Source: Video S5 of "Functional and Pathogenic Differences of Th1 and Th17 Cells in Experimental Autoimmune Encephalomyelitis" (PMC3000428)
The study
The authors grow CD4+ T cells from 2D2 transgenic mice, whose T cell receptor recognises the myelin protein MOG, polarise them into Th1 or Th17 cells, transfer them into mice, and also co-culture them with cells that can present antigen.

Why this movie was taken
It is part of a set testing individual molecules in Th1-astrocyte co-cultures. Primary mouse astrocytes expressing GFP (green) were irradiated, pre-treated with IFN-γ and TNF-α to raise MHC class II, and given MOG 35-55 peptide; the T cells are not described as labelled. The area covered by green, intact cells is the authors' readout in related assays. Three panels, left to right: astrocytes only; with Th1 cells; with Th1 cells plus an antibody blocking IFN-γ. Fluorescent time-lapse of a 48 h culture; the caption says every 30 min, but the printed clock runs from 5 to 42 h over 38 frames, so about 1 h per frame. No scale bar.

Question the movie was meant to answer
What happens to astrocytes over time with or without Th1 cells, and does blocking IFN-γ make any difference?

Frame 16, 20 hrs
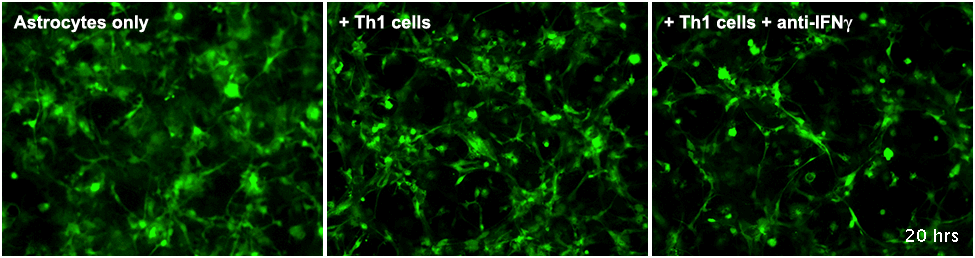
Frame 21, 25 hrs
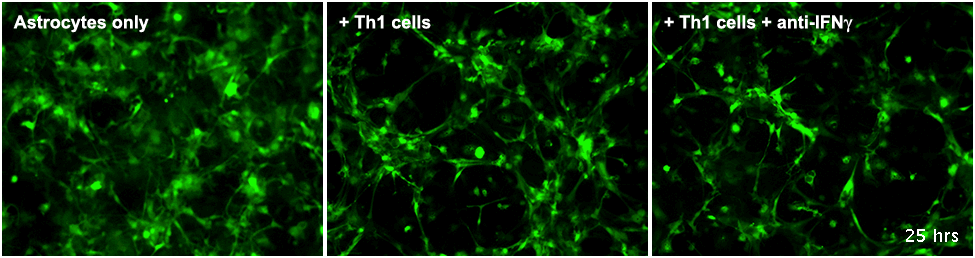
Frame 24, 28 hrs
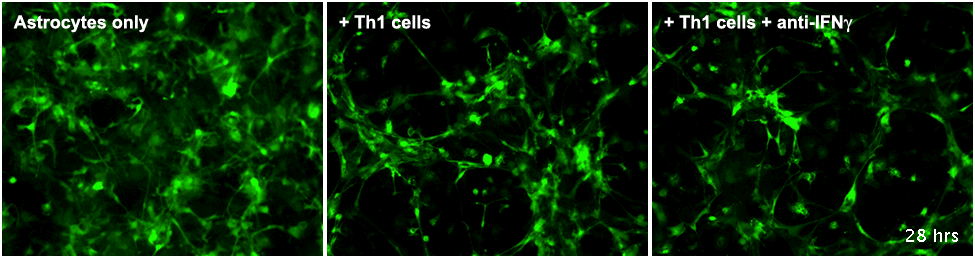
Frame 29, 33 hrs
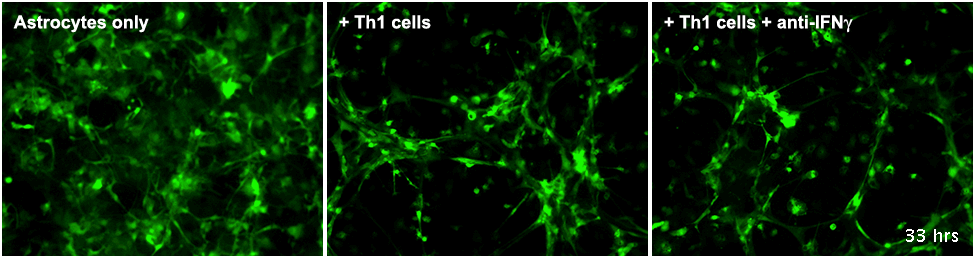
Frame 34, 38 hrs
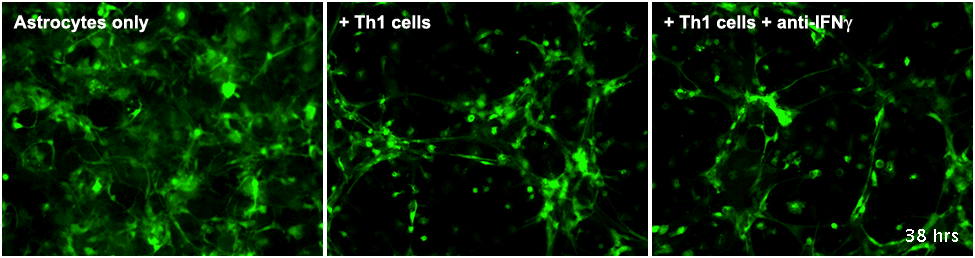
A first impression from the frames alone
A scattered population of small, dim, round or ring-like GFP bodies occupies the cleared gaps. Seen: as cords form, the gaps are not empty but dotted with small round or ring-shaped GFP bodies, many dimmer than the cords, and some stay close to the same place for hours. Inference: they could be remnants of collapsed astrocytes, microglia from the same GFP donor, phagocytes carrying swallowed GFP, or T cells that acquired astrocyte membrane or cytoplasm. If some are T cells or microglia, the GFP-area readout counts non-astrocytes and the effector or clearance cells may be visible after all. They may also simply have been hidden beneath the network earlier.

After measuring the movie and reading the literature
Round green bodies left in cleared gaps
When Th1 cells make a sheet of green astrocytes pull back into cords, dozens of small round green bodies dot the gaps; a little under half of those followed stayed in one place for ten hours, which looks more like cells or remains left behind than crawling T cells, but what they are was never tested.

What these bodies are cannot be tested here: there is one colour, no stain and no death marker. What can be measured is how many there are, where they appear and whether they stay.

The gaps that open with Th1 cells are not empty. By 42 h there are 40 isolated compact green bodies with Th1 cells and 47 with Th1 cells plus anti-IFN-γ, against 7 in astrocytes alone. Similar bodies appear in Th1 panels of all five sister movies opened, weakly in two panels, and are scarce where gaps hardly open, including Th1 supernatant.

They are not clearly special to the blockade. Per 10,000 cleared pixels the late density is 9.0 with antibody and 8.1 without. It is flat with antibody but rises from 4.6 to 8.1 without, so exposure of floor does not explain every body. Rings are a minority, 1-4 per frame.

Many stay. Of 63 bodies present at 28 h, 28 had a body within 5 pixels ten hours later, against about 5% of random gap sites; 9 sites were dark, 5 under network and 21 unclear. By +14 h, 16 were dark. Fifty-one long tracks kept position for 15-16 h and more than half their GFP, but they are a selected, still subset.

Where do they come from? Of 324 newly separate bodies, 163 lay on network-covered pixels an hour earlier, well above the 9-13% expected for random gap pixels. The other 161 did not, so some arrive or round up later. In one gap a bright pair is visible as the hole opens and remains as its rim recedes.

The best reading, about 60%, is that many are cells of the GFP donor left attached as the sheet contracts. Their size matches rounded GFP fibroblasts. Beta-actin-GFP microglia would be green, and purification was gentle shaking and passage; microglia hidden beneath astrocyte monolayers are a known failure of shaking (PMC3419615). Dead but attached astrocytes are the main rival. T cells painted green are unlikely as the main population, though some mobile or stalled ones cannot be excluded.

For the readout the bodies supply 7-16% of positive area with Th1 cells and 13-26% under blockade, depending on threshold. Positive area still falls to 0.45-0.69 of its start, so the clearing stands.

Figure 7B pictures these bodies; the text passes over them. The finding is real, repeats, and is probably ordinary. Iba1, GFAP, a viability dye and T cells in a second colour would settle it.

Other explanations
1. Mostly dead or dying astrocytes and debris (about 30%; overlaps with the above if dead cells stay sealed and attached). For: bright rounding cells in the anti-IFN-γ panel at frames 6-18; 16 of 63 sites dark by +14 h; with the caspase inhibitor late density is 3.7 against 7.9 and 8.6 in the other S6 panels and Fig 7B ZVAD also shows fewer. Against: cell size; 51 of 51 long tracks keep over half their GFP, though fading bodies may drop out of tracking; the ZVAD difference vanishes at threshold 36 and is one field.
2. Phagocytes carrying swallowed GFP: not separable, because donor microglia are already green.
3. T cells that acquired astrocyte GFP as the main population (about 5%). For: CD4 trogocytosis is known (PMC3852262, abstract); 5.7-6.4% of long-track steps exceed 8 px when allowed, and the fate of 35 of 63 bodies is not resolved, so some mobile cells may exist. Against: 28 of 63 stay 10 h; size match; many are as bright as cords. Stalled round T cells exist (PMC8100528).
4. Noise or fixed optical marks (<2%): random sites 4-6%, and bodies arise over time.
5. Special effect of IFN-γ blockade: not supported, 9.0 against 8.1 per 10,000 gap px.

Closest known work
Nearest opened: PMC3419615 (keyword passages). Same: primary astrocyte cultures are about 90-95% pure at best and shaking misses microglia strongly adherent or 'blanketed by astrocyte monolayers'. Different: no T cells, retraction or GFP-area assay. Left as new: only the count and persistence of bodies exposed when Th1 cells make the sheet retract, without identity.
PMC3000428 (source, opened): bodies pictured, not discussed.
PMC8100528 (opened by keyword): human CD8 T cells on astrocytes, some round and stalled; different cell type, 2 h tracking.
Abstracts only: PMC9138960 (residual microglia); PMC3852262 (CD4 trogocytosis from APCs); PMC3312890 (astrocytes engulf dead cells).

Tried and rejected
Claim that the bodies as a whole stay and keep GFP: narrowed after the unselected test (28 of 63 at +10 h). Enrichment under IFN-γ blockade: not found per cleared area. Ring as the main form: 1-4 per frame. Predominantly T-cell-like motility: not found; the same test does show non-staying bodies in S7 (1 of 34). Caspase dependence: threshold-dependent, one field, left as a lead. GFP loss: S6 ZVAD long tracks did fade (median 0.75, 2 of 8 below half), unlike S5. Searches on sheet dewetting, T-cell trogocytosis from astrocytes and GFP-area artefacts gave nothing closer.

